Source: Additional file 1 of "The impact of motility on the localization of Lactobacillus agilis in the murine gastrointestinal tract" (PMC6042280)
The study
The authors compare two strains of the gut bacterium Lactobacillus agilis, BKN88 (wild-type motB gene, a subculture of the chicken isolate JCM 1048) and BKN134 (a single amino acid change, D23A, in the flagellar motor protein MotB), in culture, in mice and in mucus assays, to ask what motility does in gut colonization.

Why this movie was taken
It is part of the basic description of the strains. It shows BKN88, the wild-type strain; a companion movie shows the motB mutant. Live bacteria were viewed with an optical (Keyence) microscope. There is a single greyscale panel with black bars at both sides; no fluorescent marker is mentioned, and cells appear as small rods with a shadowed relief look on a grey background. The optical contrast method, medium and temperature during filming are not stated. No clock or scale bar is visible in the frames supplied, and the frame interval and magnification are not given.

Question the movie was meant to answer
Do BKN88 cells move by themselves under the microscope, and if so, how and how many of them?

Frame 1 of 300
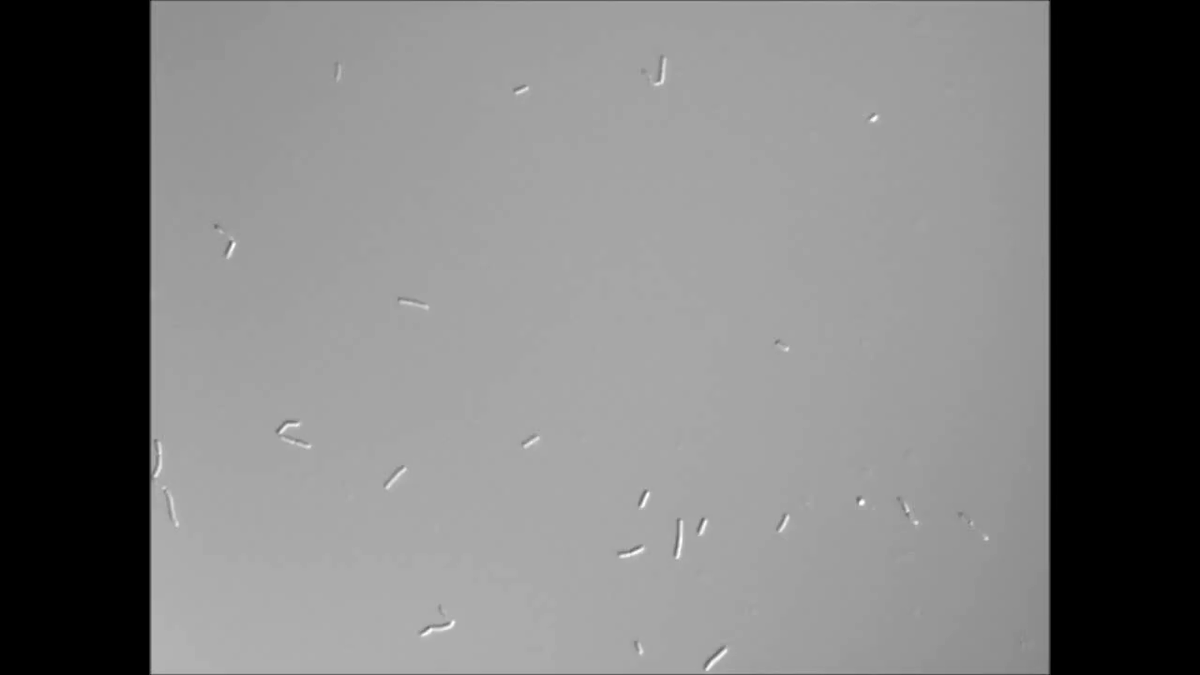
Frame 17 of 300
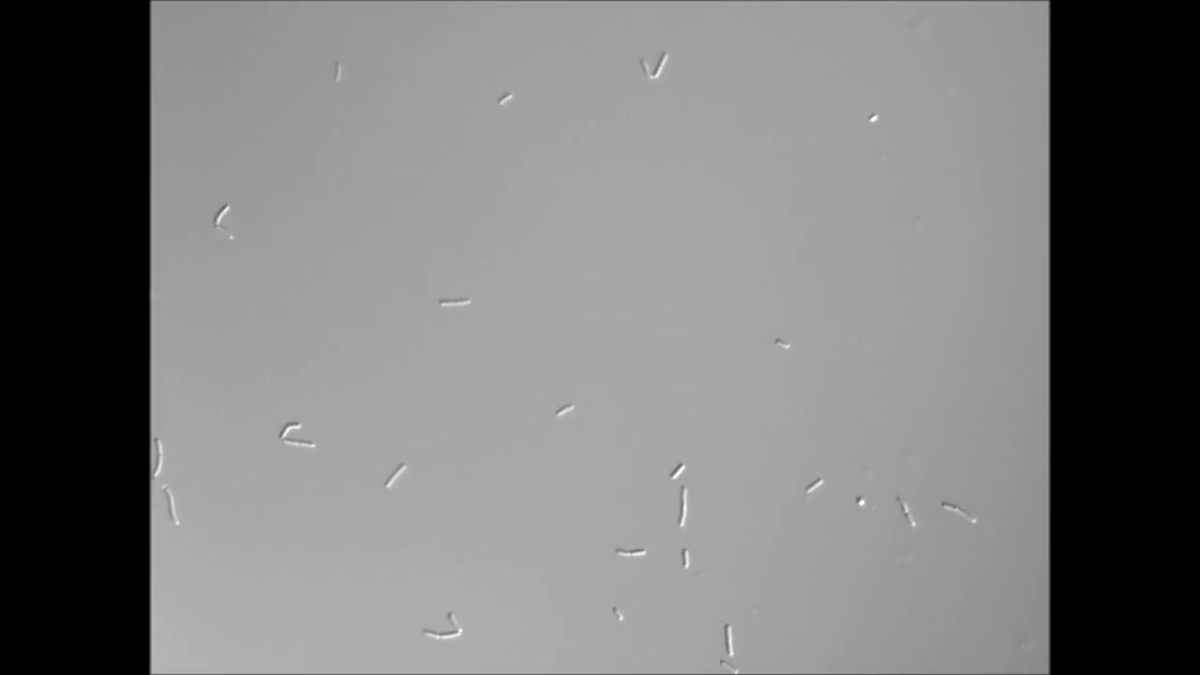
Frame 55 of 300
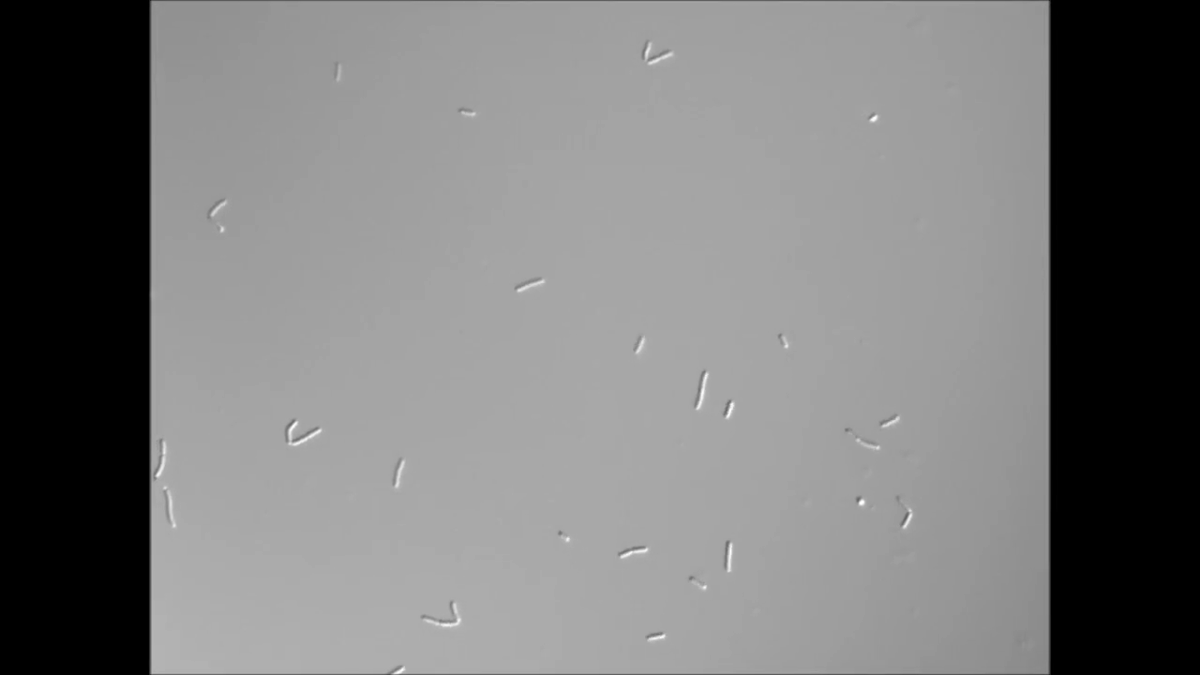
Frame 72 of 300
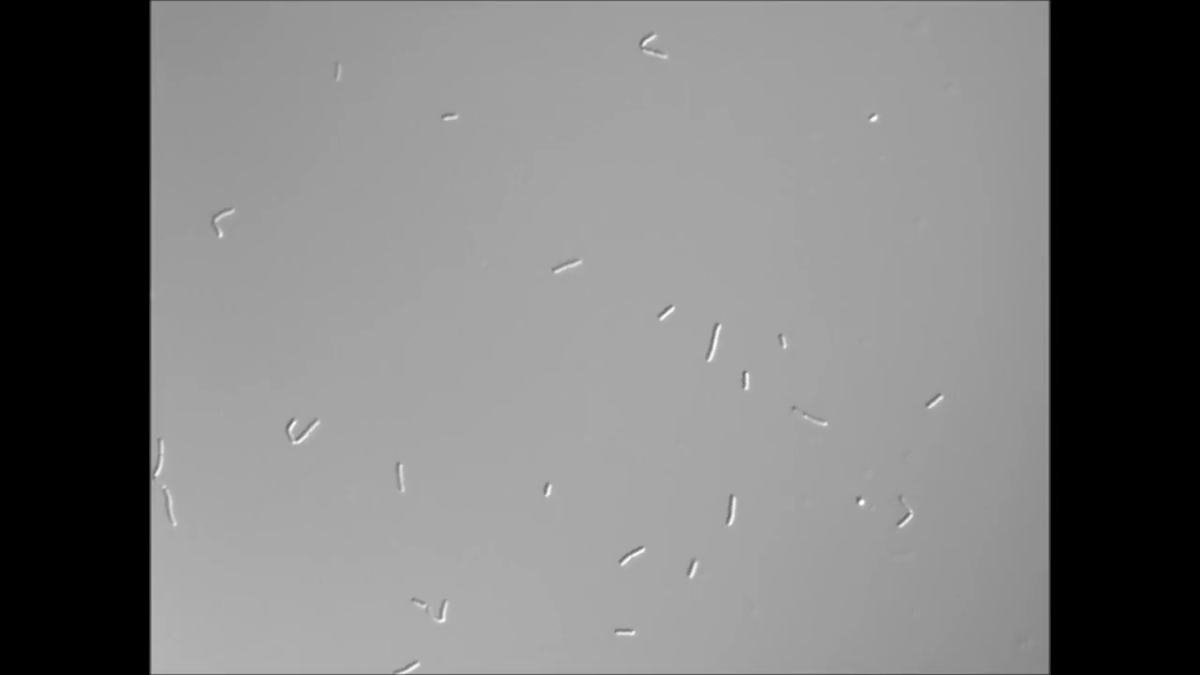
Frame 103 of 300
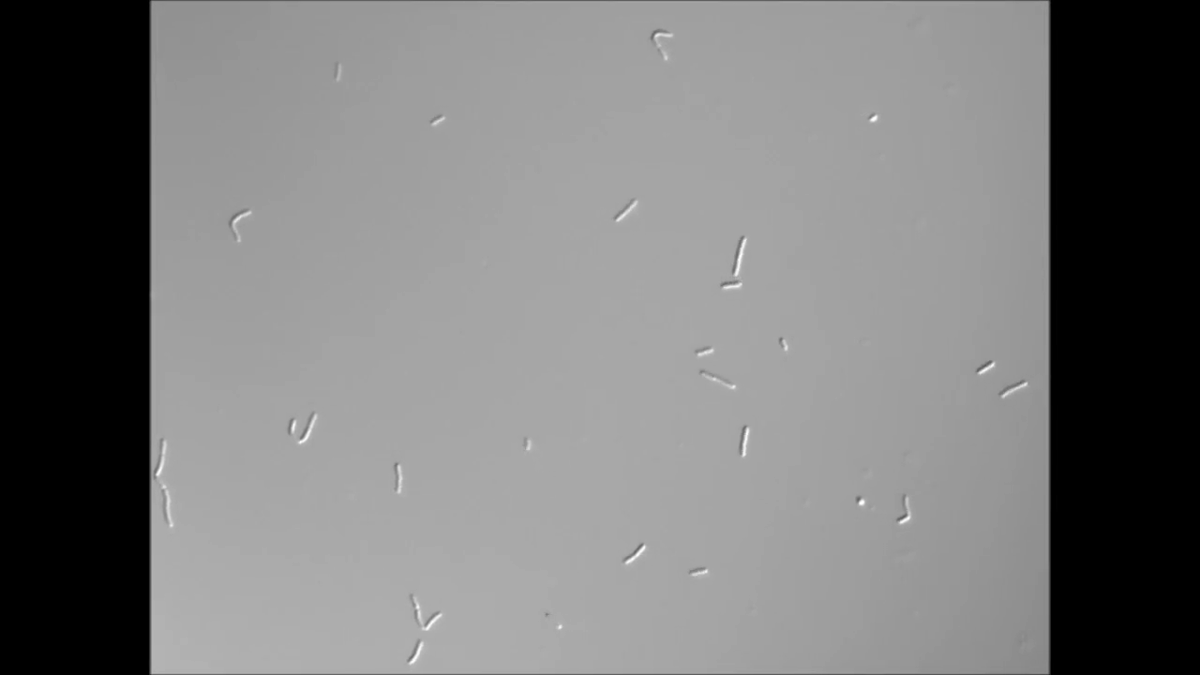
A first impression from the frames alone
Folded chains travel small orbits in step with their rotation, like chiral swimmers. Seen: the top chain's centre moves up, right, down and left, nearly closing a clockwise loop about a body length wide as its shape completes one clockwise turn. The left-centre chain follows a smaller anticlockwise arc while turning anticlockwise. Fixed dot-like cells hold position. Established: a rigid self-propelled body with off-axis thrust moves in circles at its own turning rate. Inference: the chains are free or weakly held motor-driven swimmers, and the fold sets the handedness. Opposite senses argue against a single wall-induced handedness. A tether away from the body centre could also make an orbit.

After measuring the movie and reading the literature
Folded bacterial chains turn slowly about one end
In one movie of motile gut bacteria, 3 of 3 tracked folded chains turned by more than 200 degrees, two of them about a point on or beside an end cell, while 8 of 8 well-fitted bodies of a mutant with a disabled flagellar motor hardly turned; whether the motile chains swim freely off-centre or are loosely stuck at one end cannot be told.

Motile Lactobacillus agilis BKN88 often stays joined in short chains, some folded into a V or hook. The first reader saw two of them orbit in step with their own turning and proposed free chiral swimmers.

What cannot be tested comes first: flagella and glass contacts are invisible, there is one movie per strain, and no scale or clock. The cause of the orbit therefore stays open.

The observation holds for 2 of 2 named chains. A shaded polyline fitted to each shows the top chain turning clockwise 334 degrees while its centre loops at about 16 px radius and ends 5 px from its start. The left-centre chain turns anticlockwise 224 degrees along an arc of about 11 px radius. Velocity follows the body frame more than the image (0.74 against 0.07; 0.69 against 0.49). A third folded chain turns 214 degrees but shows no such locking, and at least three other bent chains were not tracked, so this is not a rule for all.

In the motB D23A movie, 8 of 8 well-fitted bodies, five of them chains, span 10-27 degrees. Motor drive is the natural inference, though stronger sticking of mutants on that slide is not excluded.

Locked orbit and orientation do not separate a free swimmer from a held one: both rotate about a body-fixed point. The place of that point is informative. To frame 240 the top chain pivots 3.4 px from its long-arm tip, and the left chain 0.6 px from its terminal segment's axis. That suits an end cell loosely held on glass and roughly meets the reader's own refutation test. Against it, the third chain pivots 9 px off its body; both pivots later slip 6-12 px, in the top chain after a passing rod; and pivot wander is no tighter than mutant scatter. A force-free model with short-arm thrust predicts the top pivot to 4.9 px, but single-arm thrust misses the left by about 20 px, and only a fitted mixture comes within 5.9 px. I rate the two readings about even.

The idea that the fold sets handedness is not supported: the two chains share a planar fold but turn oppositely.

The paper uses the movies only as motile versus non-motile; Fig. 1, its only figure of this experiment, shows no chain motion. The nearest result I opened, L-shaped particles that circle through their asymmetry, is the same principle. What is left is a small bacterial example of known physics.

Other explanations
(1) Free or wall-hugging chiral swimmer, the first reader's idea: about 46%, not separable from the above. FOR: top chain matched to 4.9 px with no fitted thrust; left chain matched to 5.9 px by a mix of thrusts chosen to fit, sense correct when both weights are reversed; bottom chain travels 42 px while turning. AGAINST: long-arm thrust alone misses the left pivot by about 20 px and uniform contour thrust misses both; an added trailing bundle moves the predicted top pivot away; two pivots on end cells would be coincidence. (2) Passive Brownian turning: about 1%; 8 of 8 mutant bodies span 10-27 deg. (3) Flow, drift or passing cells as the main cause: about 3%; fixed dots hold position by eye and the chains turn in opposite senses; one passing contact was seen, near 248-260. SUB-CLAIM that the fold sets the handedness: not supported. With the fold opening upward, top and left chains both have the long arm on the right yet turn oppositely. Which arm pushes, or which end is held, could decide; untested. Opposite senses do argue against a single wall-imposed handedness.

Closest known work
Nearest opened: PMC8479359 (passages): L-shaped self-propelled particles rotate in one direction and follow circular-like paths because of shape asymmetry. Same principle; synthetic and simulated. Left as new: only that folded chains of a motile lactobacillus do something alike, in 2-3 chains. PMC9325389 (passages): Salmonella doublets on glass swim wider circles (median radius ~96 um) than singlets (~39 um); straight doublets, circles far larger than the body. PMC4802830 (passages): same strain BKN88, peritrichous, almost all cells actively moving in exponential phase; nothing on chain rotation in those passages. PMC7268542: word search on motile lactobacilli found nothing on chains or swimming mode. PMC10381017 (not opened, abstract): E. coli tethering and rotation assays, the standard relative of the held-end reading. PMC4438609 (not opened, abstract): E. coli near-surface circles with sense set by surface properties.

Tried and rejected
Centroids from plain thresholding were avoided because DIC hides arms along the shear axis. Constant velocity angle to the body was rejected as a test of swimmer against tether: both are rotation about a body-fixed point; pivot location was used instead. Drag models: short-arm thrust fits top (4.9 px), long-arm thrust misses left (~20 px), uniform contour thrust fails, an added bundle worsens top. Pivot wander against mutant scatter: not discriminating. Bottom chain: no phase locking and no on-body pivot. Mutant fits m5, m8, m11 and one WT rod fit failed and were dropped; the first bottom-chain fit failed and was redone. The 2.7 px/frame rod speed is an eye estimate from one rod.

